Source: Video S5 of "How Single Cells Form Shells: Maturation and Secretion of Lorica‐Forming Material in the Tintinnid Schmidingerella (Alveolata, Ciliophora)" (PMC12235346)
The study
Tintinnids are marine planktonic ciliates that live in a shell, the lorica. At division the posterior daughter (opisthe) keeps the parental lorica, while the anterior daughter (proter) leaves and builds a new one from lorica-forming material (LFM), stored in the cell as granules. The authors use electron microscopy and live light microscopy to follow how LFM matures, is secreted and becomes a lorica.

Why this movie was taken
It is part of the live observations of cells after division. It shows three living proters from a monoclonal culture (strain SPMC 176, Northeast Pacific, species not named) under a compound microscope with interference contrast optics. There is no stain or fluorescent marker; LFM granules are visible because they are highly refractile. The three cells are probably shown one after another, but this is not stated. The last frame is a credit card. No clock or scale bar is visible in the frames supplied; frame interval and playback speed are not given.

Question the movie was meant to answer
Where and how does LFM leave the proter, and what, if anything, happens to the granules once they are in seawater?

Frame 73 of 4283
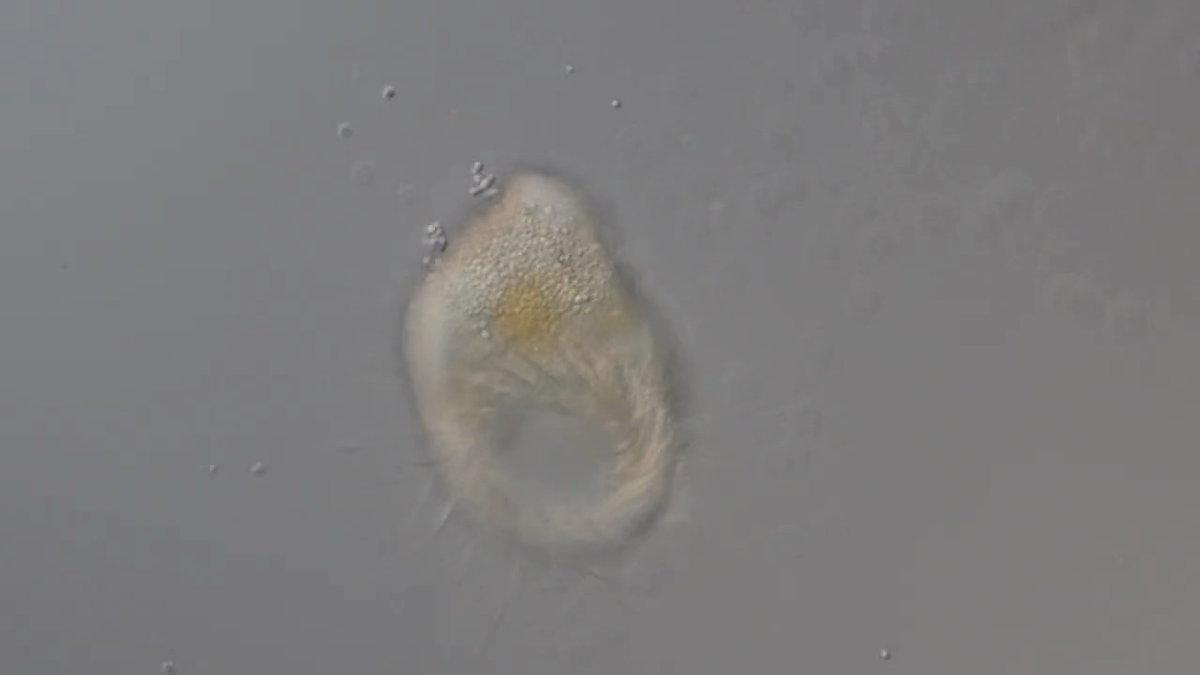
This tintinnid is a proter, the anterior daughter of a division, and it has no lorica: no wall surrounds the body, which tapers to a bare posterior end where a settled cell would be anchored in its shell by a stalk. At the opposite, anterior end, the collar of membranelles, compound cilia that in tintinnids drive swimming and feeding, encircles the clear peristomial field, with fine ciliary tips fanning into the water.

Before division, a tintinnid stockpiles lorica-forming material (LFM) as granules, which the proter must then export and shape into a wall. Here the store is still large: hundreds of refractile granules crowd the posterior half, stopping short of the extreme tip. The pigmented mass beside them is probably food in a vacuole.

Export has probably begun, and the opening title calls this scene release of LFM. Two small clusters of similarly refractile granules lie outside, against one flank of the posterior body, and a few single particles lie farther off. Their likeness to the internal store fits secreted LFM, but this view alone cannot exclude leakage from a stressed cell, nor identify the exit site. The granules outside still look discrete rather than fused into a sheet. The movie should show where granules emerge and whether they swell, merge or disperse in seawater.

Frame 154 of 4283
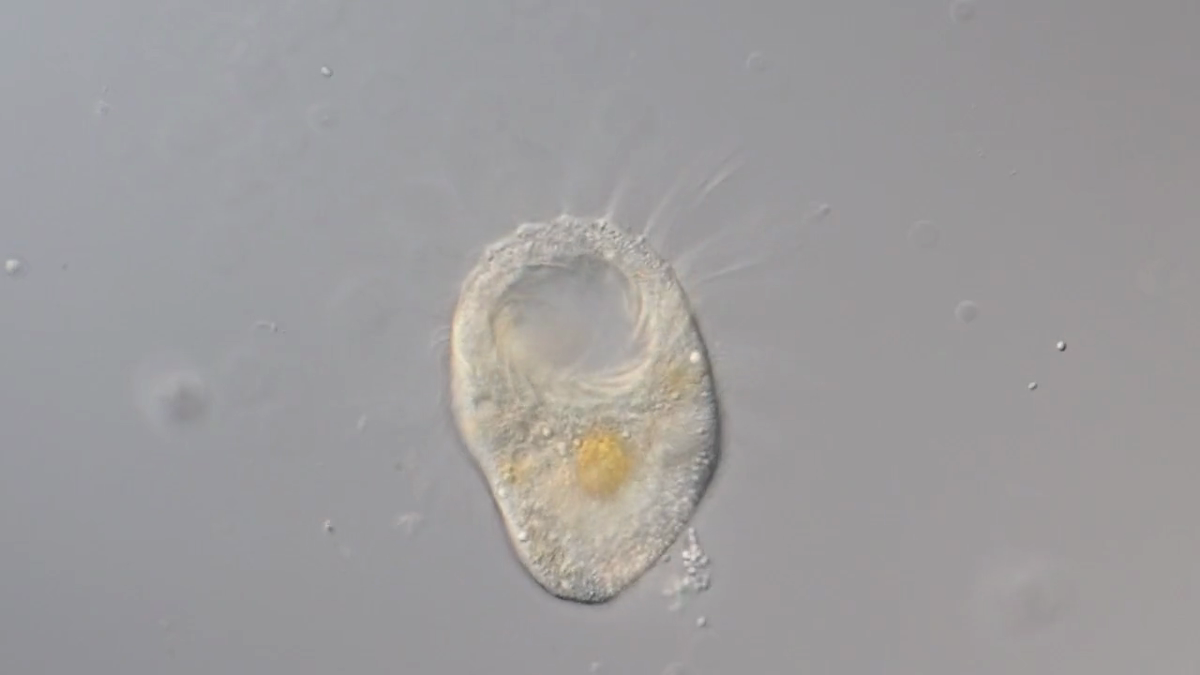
The proter still holds its LFM, and a deeper optical section suggests how it is stored. With focus near the surface, granules packed the posterior body. In the deeper plane the area behind the pigmented vacuole is paler, with granules concentrated along the margins, so the store is probably a layer beneath the cell surface. Its apparent thinning is therefore a focus effect, not evidence of export. Granules now also reach the posterior tip, correcting my earlier reading. The collar rim is finely granular too, but whether this is LFM is unclear.

The picture goes black between the two views, and the cell now lies the opposite way round, so the turn itself and the time it took are not shown. The loose external granules are again beside one posterior flank, and that flank is the same one if the cell simply turned end for end. That fits secretion nearby, or sticky material held against the cell, and argues against a chance encounter with debris. No granule is seen crossing the surface. Those outside remain distinct beads, without visible swelling or fusion into a wall.

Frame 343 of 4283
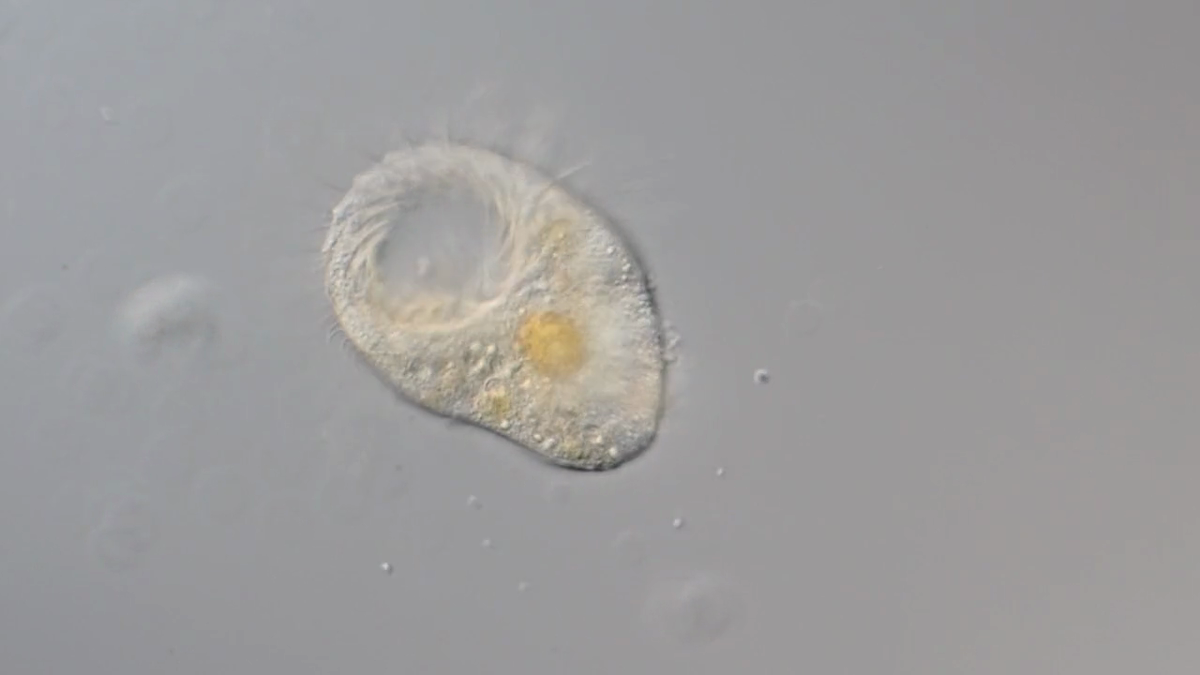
The proter is probably shedding LFM from one flank, with the released granules failing to gather into a wall. The cluster beside that flank comes free; soon afterwards a ragged clump, probably the same one although it was lost from view in between, drifts past the posterior end, rises along the opposite flank and settles at another focal level. Currents from the beating membranelles probably carry it round, and its beads stay stuck together on the way. A small new group of beads then touches the first flank, a little farther forward. Other clumps and many single beads already lie at the lower level, so the water holds more such material than I noted, though its origin is unseen.

Focusing through the cell supports a store beneath the surface, but a lopsided one: fine granules pack the flank beside the external beads, while the opposite side holds sparser, larger inclusions. This corrects my suggestion of a general layer. Faint striations run from the vacuole toward that flank, perhaps granule rows or transport paths, or out-of-focus granules.

No granule is caught crossing the membrane, so the exit site remains inferred. Outside, beads stay separate or loosely clumped, without evident swelling.

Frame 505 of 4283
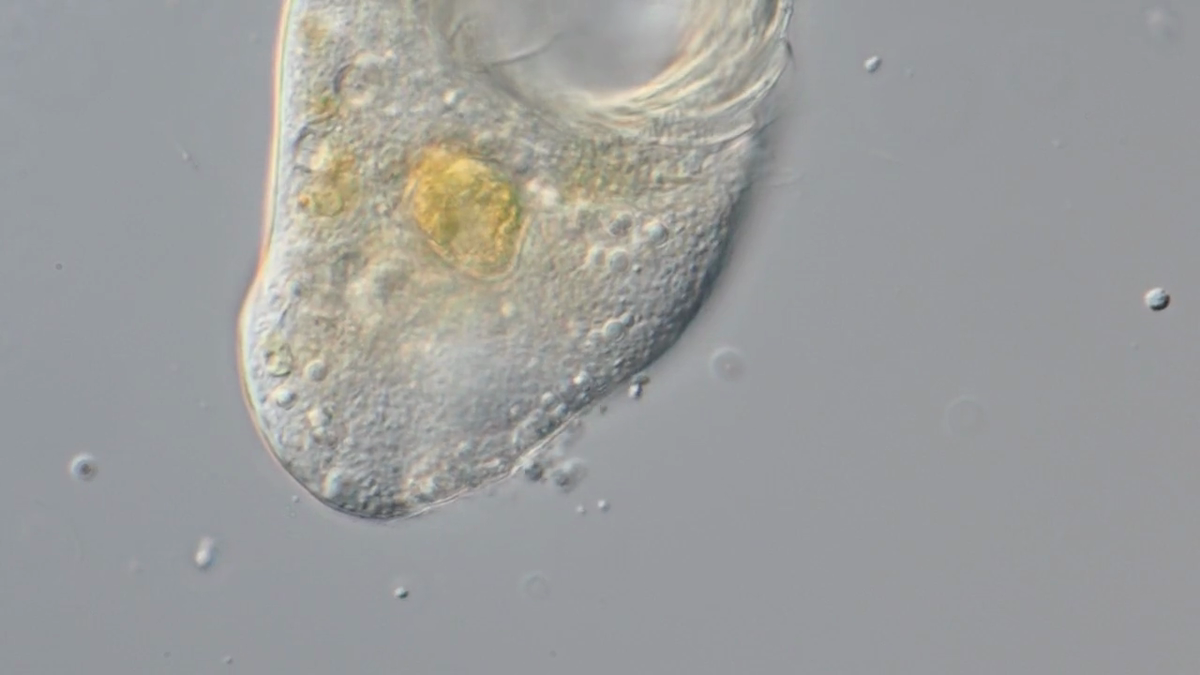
The proter is probably releasing LFM through a stretch of its posterior flank rather than from a single pore. At higher magnification, what looks like the same cell has beads strung along that flank, where its outline is scalloped. In the latest view, granules crowd just inside a thin surface line while similar beads sit directly outside it. That fits granules docking beneath the membrane for exocytosis, though none is seen crossing it. The thin line could be the cell surface or a film of secreted material.

The external beads are closer in size to the larger internal globules than to the fine granules packed around them. They could come from those globules, or be fine granules that swelled or merged on release. Once free, a pair and a small clump kept their form while in view, with no wall forming.

Fine granules and globules occupy both sides here, so I overstated the store's lopsidedness. The pigmented mass has a distinct boundary, supporting a food vacuole.

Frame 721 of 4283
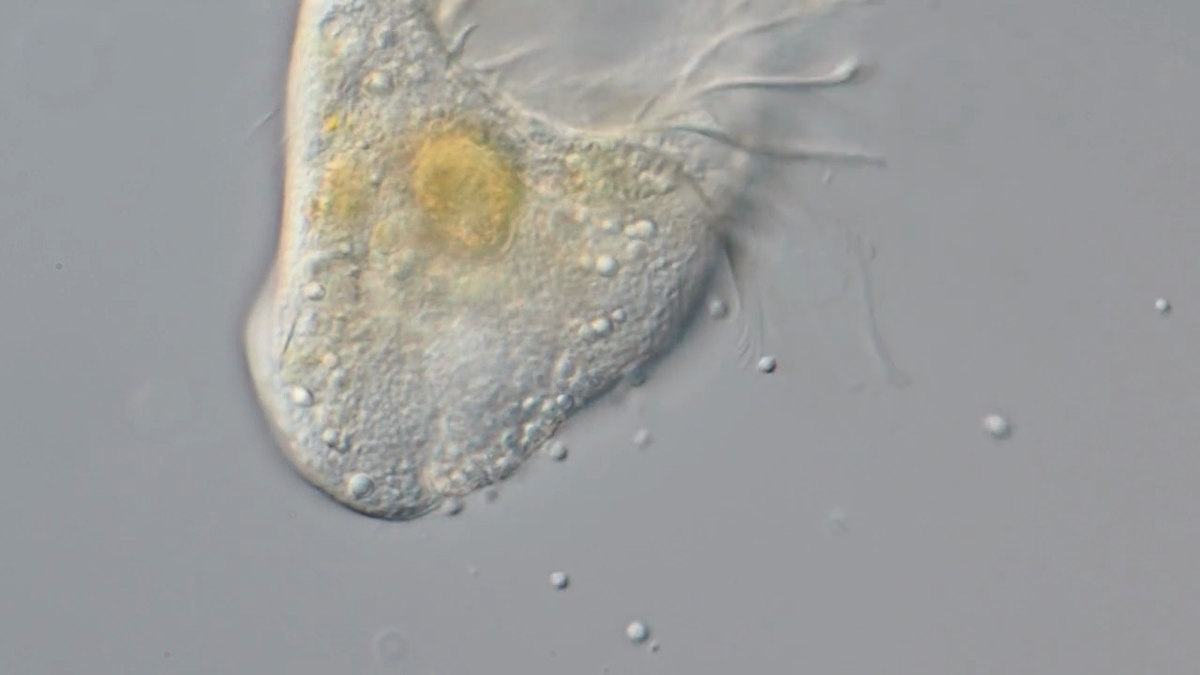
The proter keeps a loose clump of presumed LFM at its posterior flank, then loses it as the collar opens. The cell body hardly moves over this interval, so the turnover of beads beside it reflects water flow, adhesion and possibly fresh release rather than swimming. The clump stays at the flank while the membranelles are curled around the peristome and just as they begin to splay over that side, then thins and is gone. By the end single beads lie spaced along the flank and well beyond it. Collar currents probably carried the clump off whole or broke it up, but beads were not tracked individually and focus also shifts.

Just inside the same flank, a row of globules remains lined up near the surface, strengthening the case for a release zone there. Some external beads match these globules in size, but that does not rule out the fine granules, which could be released and then merge or swell. In Schmidingerella late dividers, a stripe of small granules lies peripherally, embedded in bigger ones (PMC11853588), so small granules may be the ones nearest to export. No crossing is seen, and the row is not clearly depleted. Outside, the beads remain round and separate, with no sheet forming.

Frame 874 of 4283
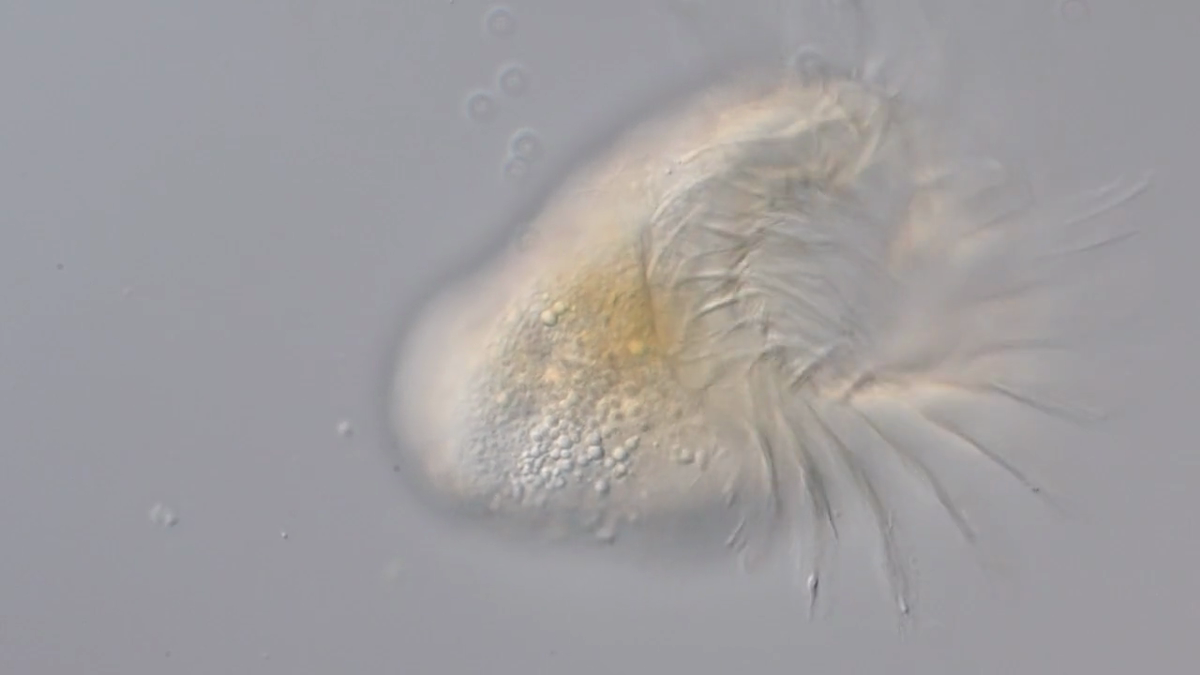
The proter appears to concentrate its larger LFM globules in a patch just beneath the surface of its posterior half, which would explain release from one flank. In this view, after a cut and possibly of another cell, closely packed globules lie behind the pigmented food mass. As focus shifts, the globules in sharp view move forward over that mass and then back, as expected of a curved layer facing us rather than of granules travelling. The row seen earlier inside the flank may be such a patch edge-on. The collar rim holds only finer granules.

A few beads come and go outside the posterior margin nearest the patch, so release there remains plausible, but no crossing is seen. Across the cell, a group of beads keeps its arrangement while the membranelles change posture. They probably adhere to the glass, so collar currents do not disperse everything. Those beads stay separate, without visible swelling or fusion.

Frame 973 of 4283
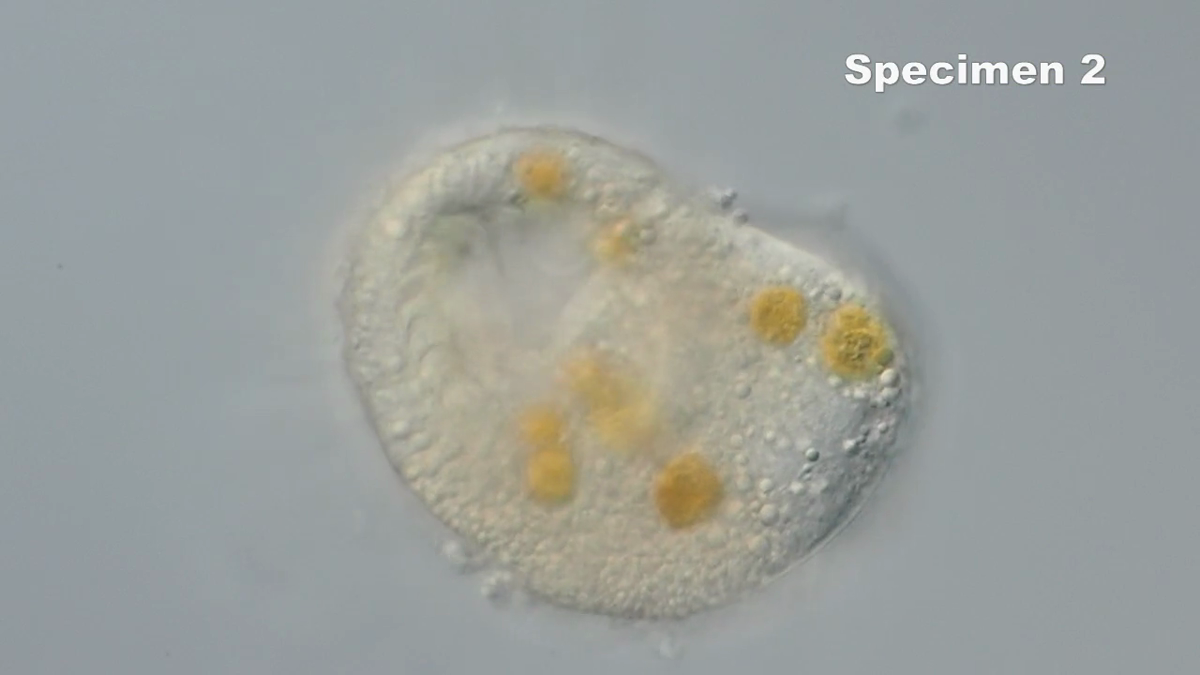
The first proter's external beads probably stick to one another, since about a dozen form a clump beside its posterior flank and keep together while the membranelles, already curled around the peristome when this view opens after a cut, beat in place. The clump ends slightly closer to the cell. A row of similar globules lies just inside the surface opposite it, again linking the subsurface store with release there. No bead crosses the surface, and the clump neither swells nor fuses into a sheet.

The label now introduces a second proter, so the earlier views, including the one I thought might be another cell, probably all belong to the first. This broader cell also lacks a lorica. It holds several rounded pigmented bodies, probably algal prey in food vacuoles; this strain has been cultured on a dinoflagellate and a haptophyte (PMC11853588). Refractile globules gather mainly at the end away from the pale peristomial area, supporting a posterior store. Small bead groups touch both flanks, so release may not be confined to one side, although beads could also drift and adhere. Its rounder shape may partly reflect coverslip compression.

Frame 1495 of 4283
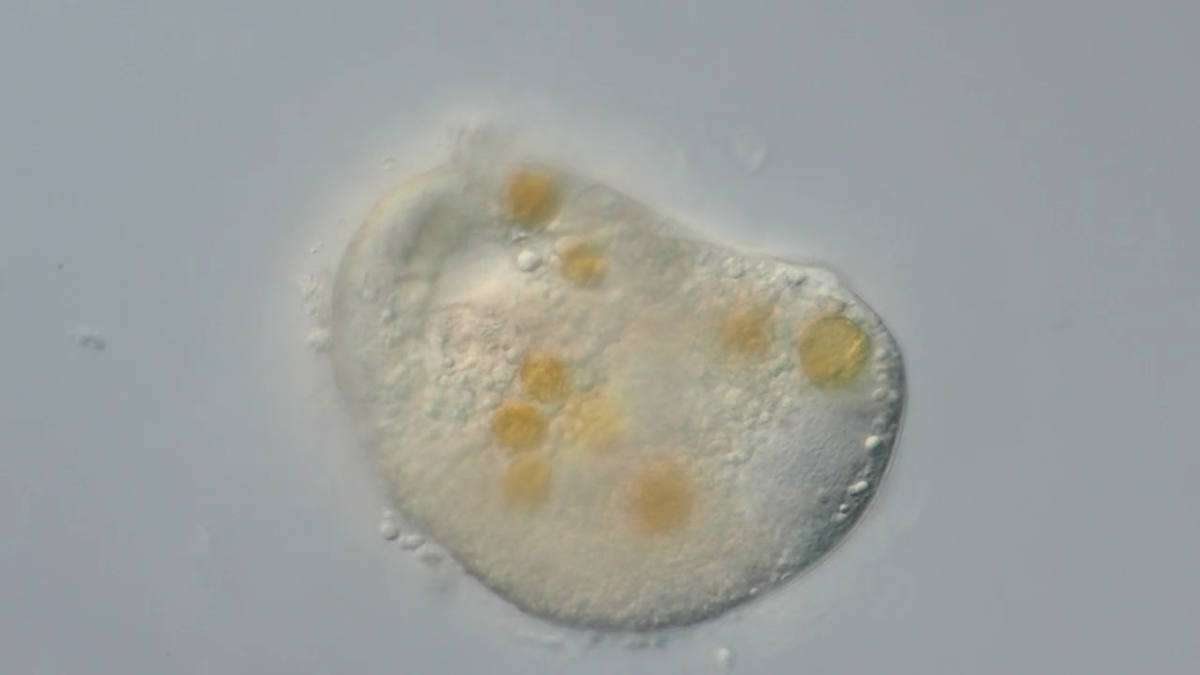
The second proter keeps most of its refractile store while its anterior end opens and closes. In one uninterrupted take, a clear space in the peristomial area enlarges and shrinks at least six times, at irregular intervals. The pigmented vacuoles behind it crowd together when it is large and spread out when it is small, so this is probably real deformation, beyond the focus changes. Curved lines inside the space look like cilia, suggesting the peristomial cavity contracting and reopening, although a filling and emptying vacuole is possible.

Larger globules pack the posterior in surface view but form a single row just inside its edge in deeper view, supporting a layer beneath the surface. Finer granules pave the adjoining flank. Similar globules surround the vacuoles near the clear space, so I made the store sound too strictly posterior.

Beads come and go along several margins, now including the anterior one. Drift and ciliary currents could place them there, so their position alone does not mark the exit site. None crosses the surface, visibly swells or fuses.

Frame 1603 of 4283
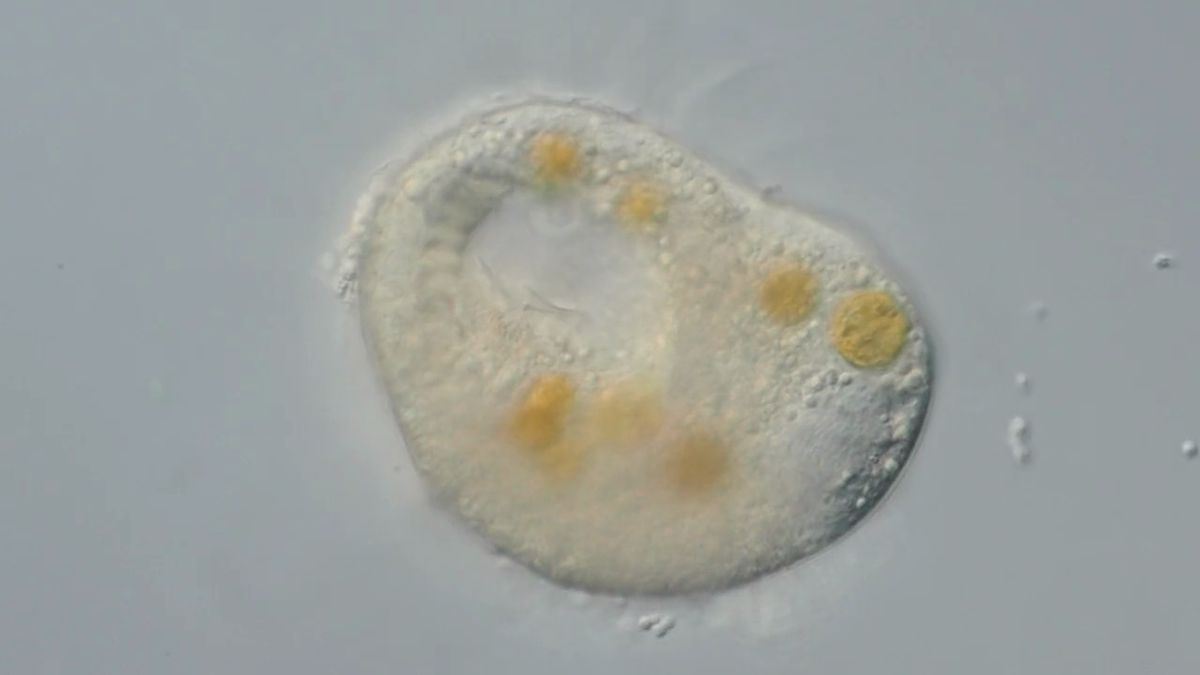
The second proter is probably still contracting and reopening its peristomial cavity: the clear space expands, narrows, then expands again. Each expansion rounds the body and crowds the central food vacuoles; each narrowing lets them spread and deepens the dent in one flank, so the deformation is reversible. Block-like bands along one edge of the space are probably membranelle bases and, with fine curved cilia inside, favour the peristome over my alternative of a filling vacuole. Repeated body contraction may also stir the granules, but nothing here shows that it expels them.

The row of globules inside the posterior edge persists without clear depletion. The picture then cuts through black and returns with the cavity open, a beaded crust beside the anterior flank that looks denser, and several single beads and a short chain in the water behind the posterior. They could be recent secretions, but could equally have drifted in, since their arrival falls in the cut and none is seen leaving the cell. The chain suggests adhesion, yet its beads stay distinguishable and form no sheet.

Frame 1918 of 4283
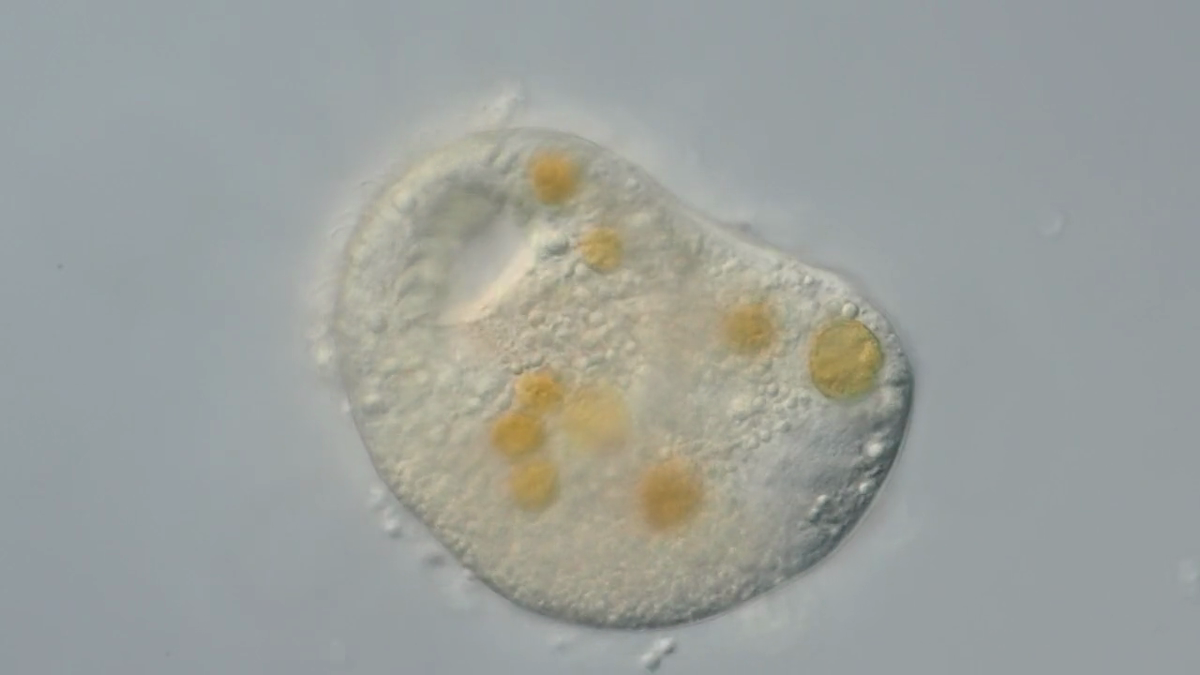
The second proter is probably pushing the floor of its peristomial cavity in and out, and that floor carries refractile globules. When the clear space narrows, densely packed globules occupy the region it gave up. At one intermediate stage a sharp cluster of them sits within the space like a dome, with membranelle bases still along the far edge. Focus alters how much of the dome is seen, but the flank dent deepens and the food vacuoles spread again when the space is small, so real deformation contributes. I had treated this mainly as a contracting cavity; a bulging floor fits better.

If these globules are LFM, a store lies against the oral surface as well as the posterior, making release there possible, but none crosses it. The posterior globules look sparse near the surface and lined up deeper, with no clear depletion.

Outside, the short chain behind the posterior disappears, probably drifting off, while beads gather along the flank opposite the dent. They remain separate, without visible swelling or fusion.

